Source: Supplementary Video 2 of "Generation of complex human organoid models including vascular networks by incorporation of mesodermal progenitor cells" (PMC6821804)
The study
The authors add mesodermal progenitor cells (MPCs), made from human induced pluripotent stem cells, to organoids and test whether this supplies stromal and vascular components. For tumour organoids, MPCs were mixed 1:1 with GFP-labelled human MDA-MB-435s tumour cells and grown as aggregates in suspension.

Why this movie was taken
It belongs to the transplantation test. Four-day-old tumour organoids (10-20 in 10 µl Matrigel) on a nylon mesh were laid upside down on the chorioallantoic membrane (CAM) of a chicken embryo at day 7 or 8 (the paper gives both). The movie shows a transplant 3 days later. Green is GFP in the tumour cells; MPC-derived cells and chicken tissue have no stated label. The dark grid is presumably the mesh (150 µm grid size, 62 µm strings). Single panel; no printed clock or scale bar; microscope type and frame interval not stated. Framing and magnification differ between the first and last frames, so shifts of the whole picture may come from filming or editing.

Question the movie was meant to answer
What, if anything, moves in the tissue at and around the transplanted organoid, and where relative to the green tumour cells?

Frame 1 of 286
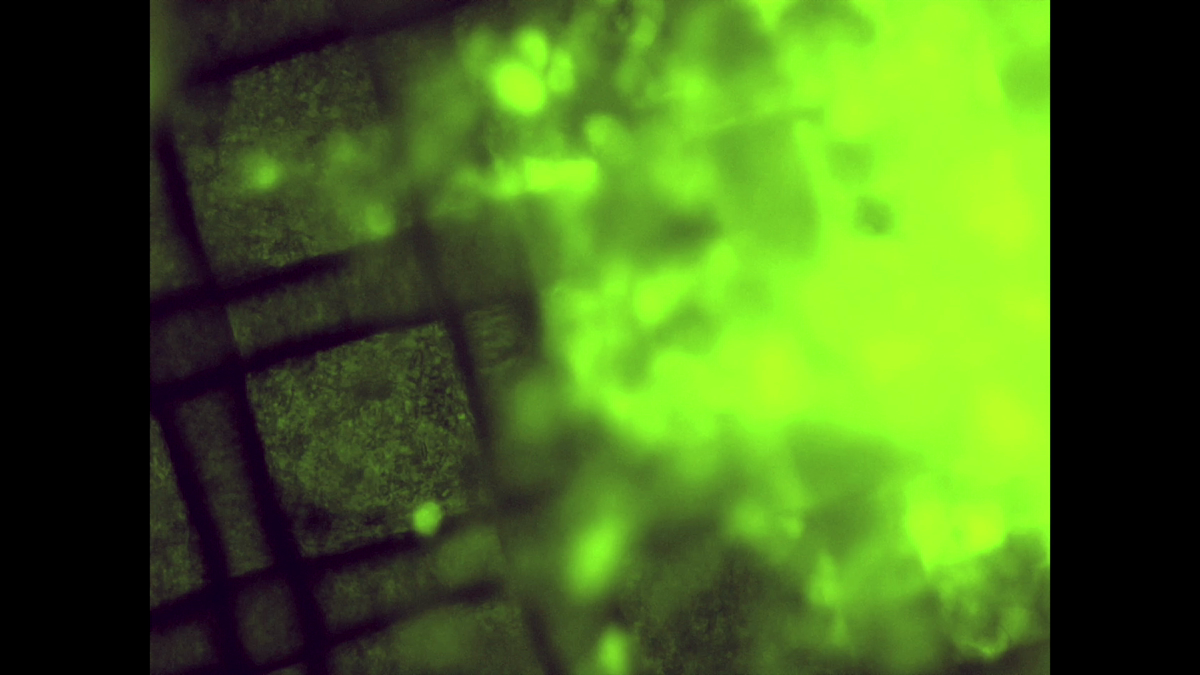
The transplant joins a human tumour organoid to the chick's main respiratory surface. The CAM carries a dense capillary plexus beneath its thin epithelium, and the embryonic heart drives nucleated red cells through it. The organoid brings GFP-labelled tumour cells and unlabelled MPCs, which can supply stromal and vascular cells. A graft this thick outgrows diffusion, so its inner cells would benefit if CAM vessels grew in or joined MPC-derived ones. Moving blood cells among the tumour cells would show perfusion, which vessel-like structure alone cannot.

Three days after grafting, the tumour cells still hold GFP and form a large, dense mass spanning several mesh openings, so many have probably survived. The signal is saturated there and blends cells at different depths, hiding any vessel inside. Toward the margin the mass breaks into clusters and single rounded cells, some lying alone over the mesh; they may have migrated, or been shed or spread when the graft was placed. GFP-poor gaps within the mass could hold MPC-derived stroma, host tissue or vessels, or be mesh shadows. The fine granular texture in the open mesh squares is probably CAM tissue, perhaps with packed blood cells. One still frame cannot show whether anything flows.

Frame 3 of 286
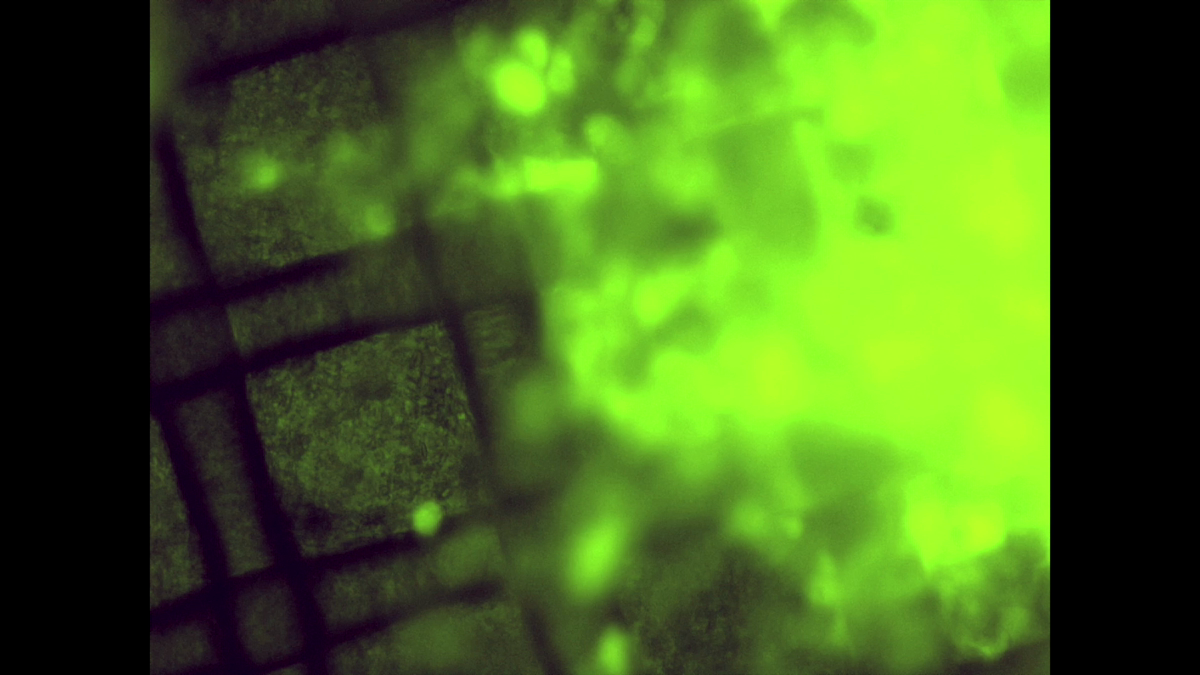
Blood flow cannot be read from these first frames, because the tissue beside the graft looks the same from one to the next. In the open mesh square next to the tumour mass, the fine dark grains keep their arrangement, including the short, elongated grains near the side facing the tumour. The mesh strings, a larger dark patch in the same square and the lone GFP-positive cell at its edge also stay put. Grains that hold their places fit fixed CAM tissue, such as the chorionic epithelium, or blood cells that are standing still. Red cells carried along by the heartbeat would change places, unless they moved too little in two frames to notice.

The grains are only a few micrometres across, so size alone cannot tell red cells from epithelial texture. The tumour cells hold their positions, and nothing visibly moves within the dense mass, where the saturated signal would hide it.

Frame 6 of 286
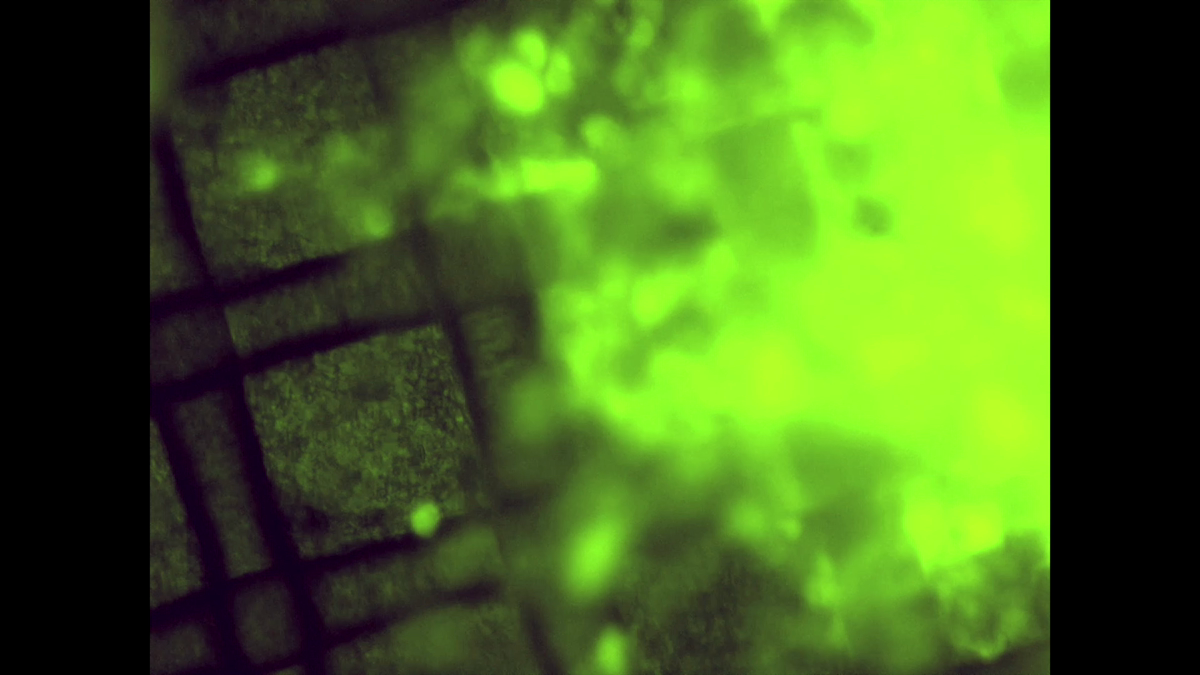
The CAM beside the graft still shows no flow that can be told apart from stationary tissue. Tumour cells, mesh and grains shift together by about 2 µm, probably from embryo motion or filming. The grains lose some fine detail at the same step, which can make them look rearranged, but they keep the same pattern relative to the mesh. The larger dark patch and the lone GFP-positive cell stay with them.

The paired dark lines fit the two edges of a single translucent nylon string. Judged against the 150 µm opening, the grains are about 5 µm across, small enough for red cells but also for surface texture of the epithelium. The fine streaks seen through the string nearest the tumour mass stay as they were, so they give no sign of blood moving behind it.

The tumour clusters keep their shapes and relative positions, showing no migration over this short interval, and the dense mass gives no sign of internal flow.

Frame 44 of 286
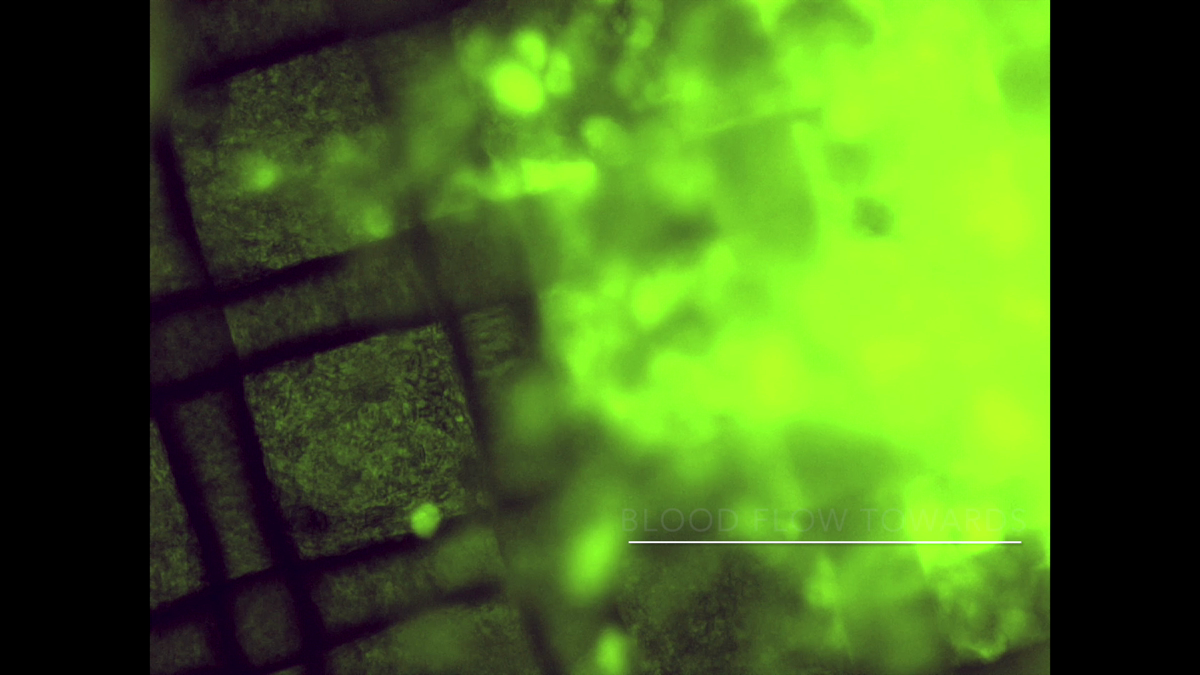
Blood cells move in one narrow stream through the CAM beside the graft, and they move toward the tumour. In the open mesh square, a channel about 9 µm wide can be followed for roughly 95 µm. It starts near the dark patch in the corner away from the tumour, passes just beside the lone GFP-positive cell and reaches the string facing the tumour. Light and dark, cell-sized elements inside it all advance toward the tumour by about 0.3 µm per frame, some 11 µm over this interval, and none run back. The width suits a capillary carrying red cells nearly in single file. The frame interval is not stated, so the true speed is unknown.

The other grains in the square stay fixed. In other CAM work, moving red cells reveal a polygonal capillary mesh around unperfused tissue islands (PMC8669669); here only one path shows such movement. The rest is probably epithelium or tissue islands, although stagnant or out-of-focus capillaries are possible.

A caption beginning "Blood flow towards" is fading in and fits this motion. The dark spot and GFP-poor gaps inside the mass stay fixed.

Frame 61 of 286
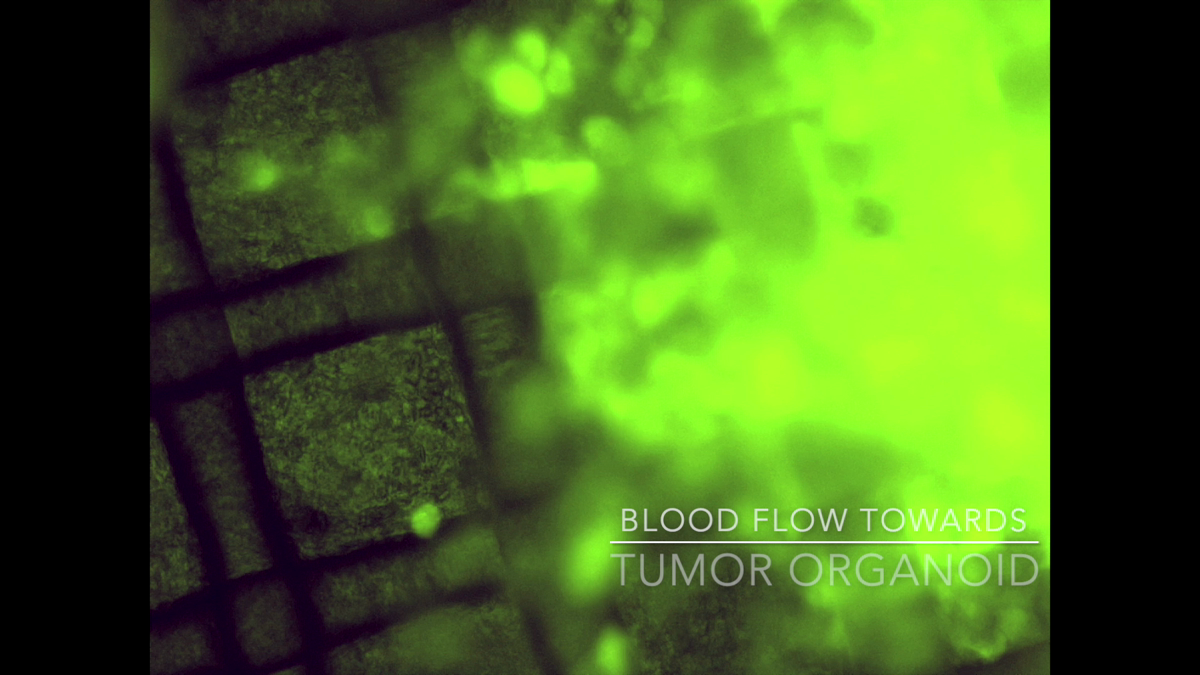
The same stream of blood cells keeps running toward the tumour. Its elements advance by about another 6 µm along the channel beside the lone GFP-positive cell, while the grains in the rest of the mesh square, the mesh and the tumour clusters keep their places. The caption, now readable as "Blood flow towards tumor organoid", agrees with the direction of this one stream.

Flow toward the graft does not by itself show that the graft is perfused. In a capillary bed, blood runs from feeding arterioles to draining venules, so host blood could approach the tumour and pass beneath or beside it without entering. The channel is lost at the string facing the tumour, where the view is blurred, so its further course is unknown.

Similar dark grains lie in a GFP-poor area between tumour clusters along the lower margin, but they hold still, so they do not show blood there. The gaps and dark spot within the dense mass remain unchanged.

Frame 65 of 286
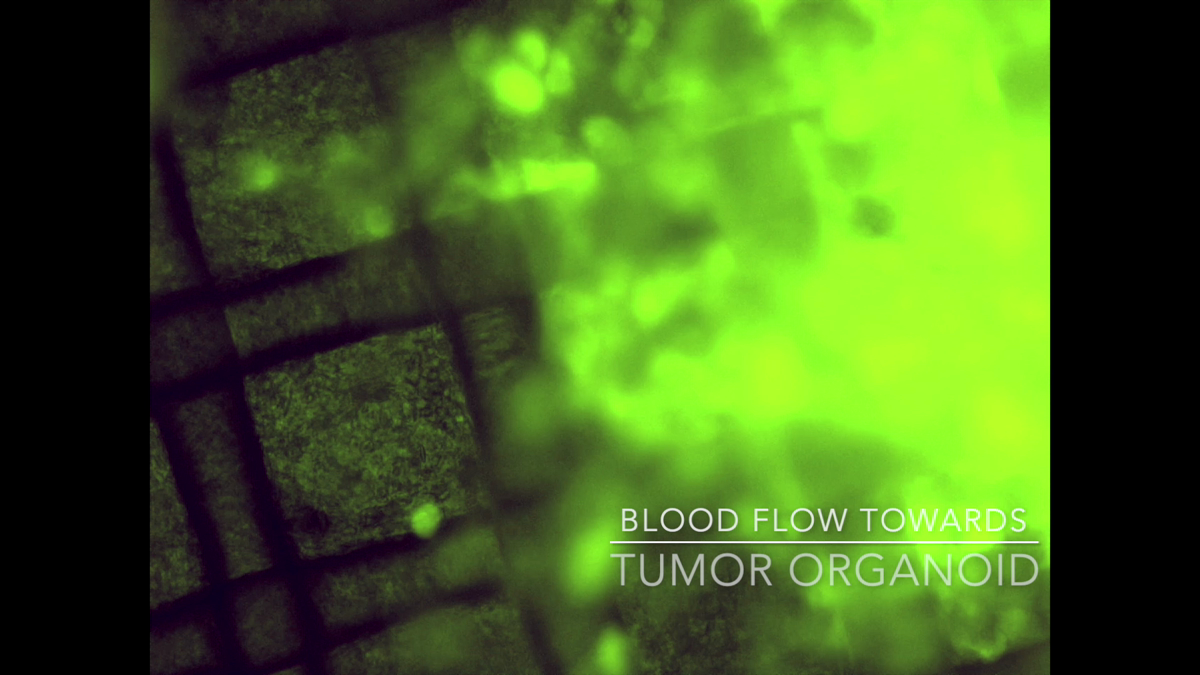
Blood cells keep moving through the narrow channel beside the lone GFP-positive cell, with no visible change in the tumour itself. In these few frames they advance only a micrometre or two, still toward the tumour, and the channel is the one part of the mesh square whose pattern changes. The grains elsewhere in the square, including the coarse ones near the tumour-facing string, keep their arrangement and their sharpness, so they behave as fixed tissue and not as circulating cells.

Within the mass, the GFP-poor clefts between tumour clusters and the small dark spot keep their outlines, and no grains pass through them. Slight brightness changes in the saturated region are no more than flicker. The clefts could still hold stroma or vessels out of focus, so the lack of visible flow there does not rule out perfusion. It leaves the evidence for moving blood outside the dense tumour.

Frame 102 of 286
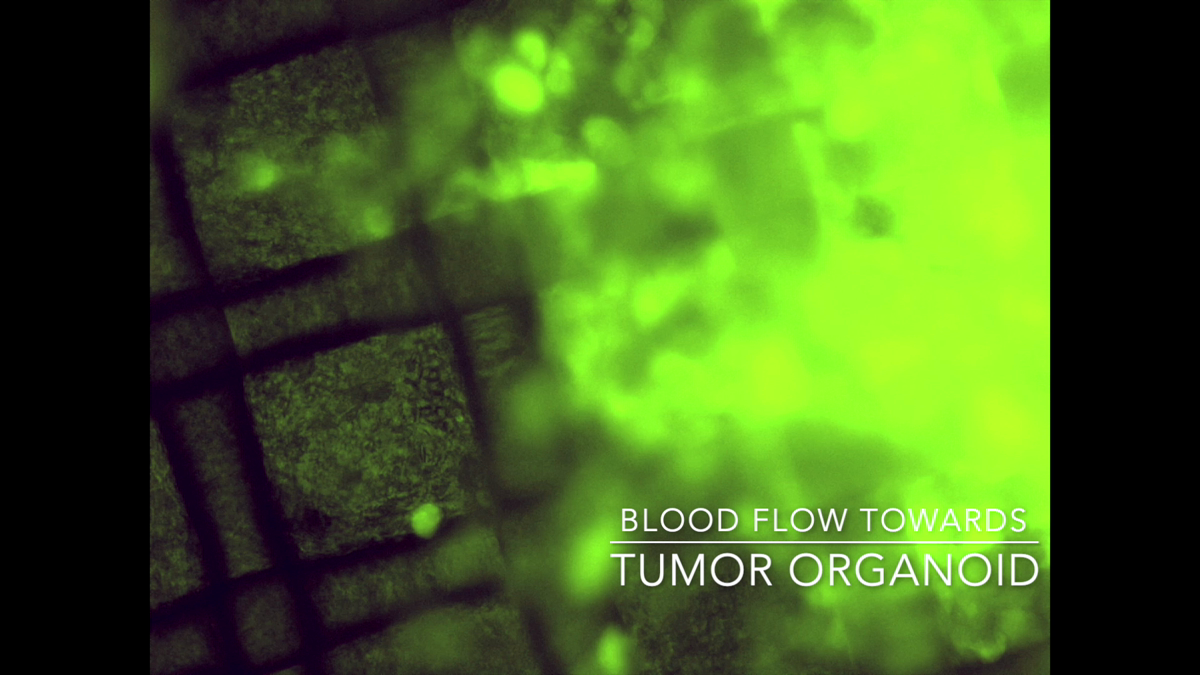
Blood cells in the narrow channel continue toward the tumour and seem to speed up, from about 0.35 to about 0.55 µm per frame by the later part of this interval. Individual light and dark elements can be followed past the lone GFP-positive cell, so this is sustained one-way transport of some 15 µm and not a jolt of the tissue. A heart-driven change in pressure or a change in flow at a neighbouring branch could quicken the stream, but without the frame interval the cause stays open.

The coarse, dark grains along the tumour-facing side of the square stay in place, as do the finer ones elsewhere. Their difference in texture is therefore a difference in fixed tissue or depth, not in flow speed. The streaks seen through the neighbouring string also keep their pattern. The tumour clusters, clefts and dark spot stay fixed, so perfusion inside the mass remains unshown.

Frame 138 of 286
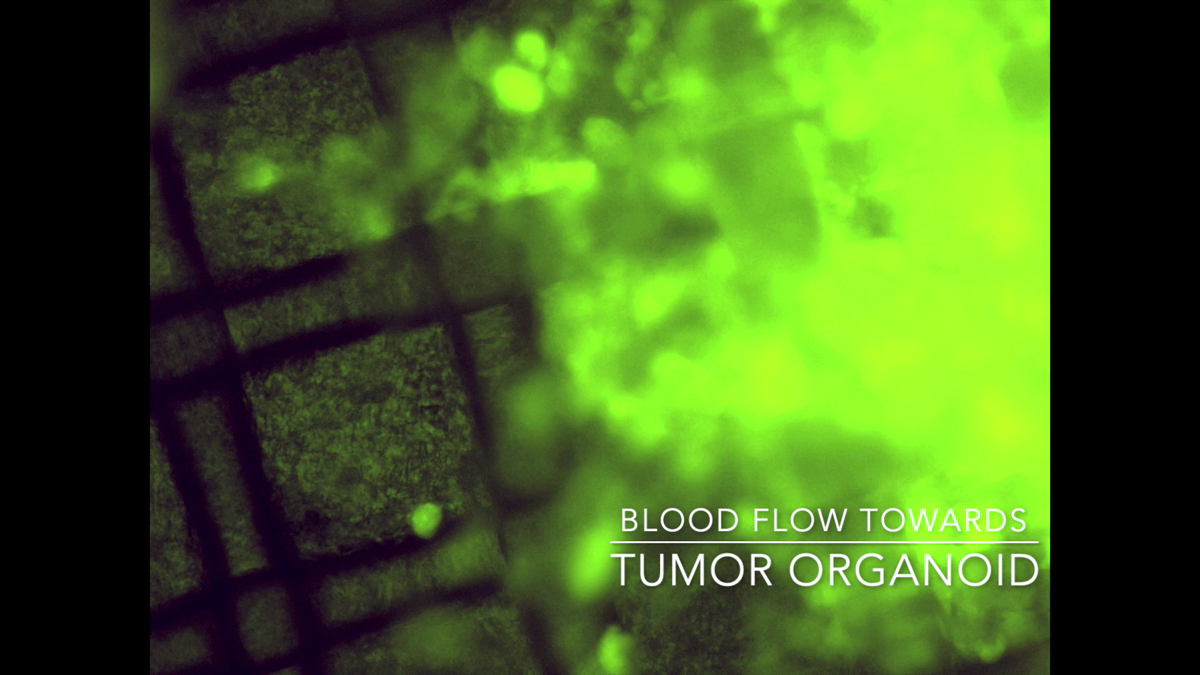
Blood cells keep streaming toward the tumour in the channel beside the lone GFP-positive cell, and slow again from about 0.5 to about 0.3 µm per frame. The direction never reverses, so the flow is uneven but one-way, as expected when pressure from the embryonic heart drives blood through a capillary.

Over the same frames the grains in the rest of the mesh square gradually change their look, most of all after about frame 120. They do not travel along any path. Tumour clusters around the dark spot and the cleft become sharper at the same time, and the grains between the lower tumour clusters gain detail too. A change shared by CAM and tumour points to a slow shift of focus through the tissue, not to blood moving throughout the square.

The tumour clusters, lone cell and mesh hold their positions, and no grains cross the GFP-poor clefts. Blood reaches the string facing the tumour, but perfusion of the graft remains unshown.

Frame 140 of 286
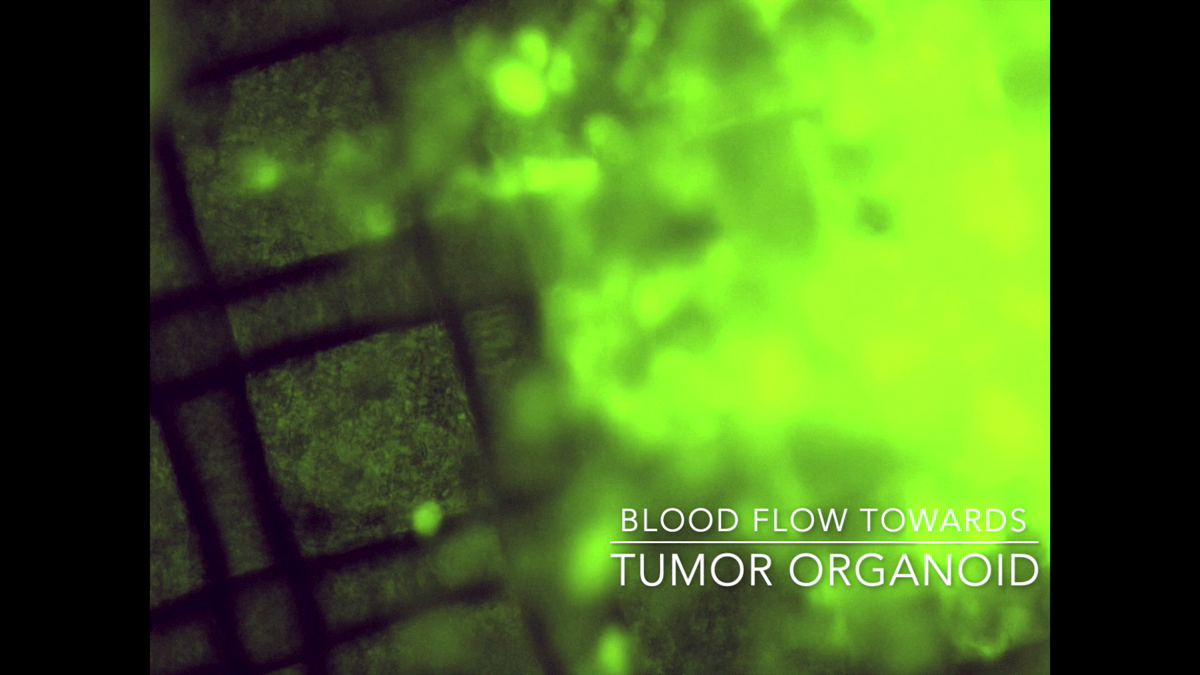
No biological change takes place in this interval: the clip jumps back to its beginning, so tumour, CAM and blood all return to their earlier state. Frame 140 matches frame 5 almost exactly, down to the single grains in the mesh square and the position of the elements in the blood channel. The small bright cluster beside the dark spot loses its fine detail, and a rounded tumour-cell patch near the cleft fades into haze, because focus had slowly moved toward them before the jump. The fading is therefore not evidence of GFP loss or cell death.

The finer, lower-contrast grains in the square have the same cause and say nothing about faster flow or fewer red cells. The mass, the lone GFP-positive cell and the mesh keep their places across the jump. No cells cross the clefts inside the mass, so perfusion there remains unshown.

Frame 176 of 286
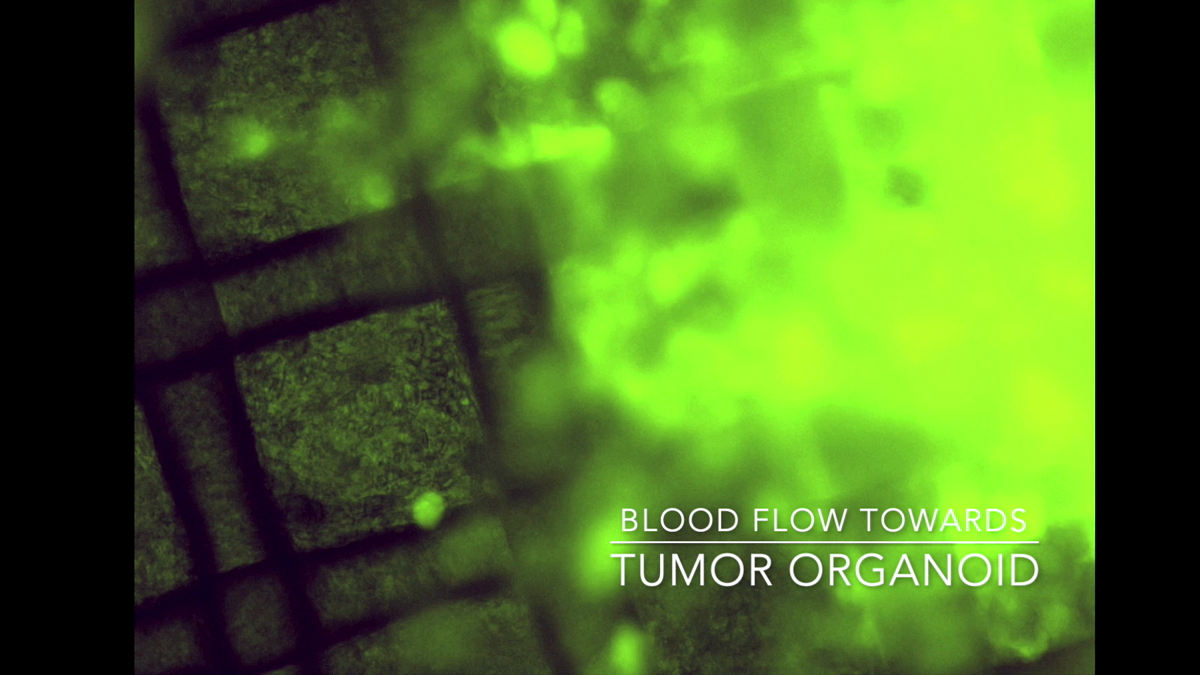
Blood cells again stream toward the tumour in the channel beside the lone GFP-positive cell, but this is the same passage of cells as before: the clip replays frames 5 to 41 with an added zoom. The elements advance tumourward at the same 0.3 µm or so per frame. Seeing them again at higher magnification shows that the motion belongs to the recording and not to video compression, but it does not show that flow lasted longer.

The mass seems to spread outward, but the dark spot, clefts, lone cell, mesh and picture border all enlarge together by about 7%, gradually at first and then faster. The tumour cells keep their relative positions, so the tumour neither grows nor migrates. Once the zoom is allowed for, the grains in the rest of the mesh square and the darker corner patch stay fixed.

The channel is again lost at the tumour-facing string, and no cells visibly cross the GFP-poor clefts. Moving blood is evident only outside the dense tumour, whose saturated signal could hide vessels.

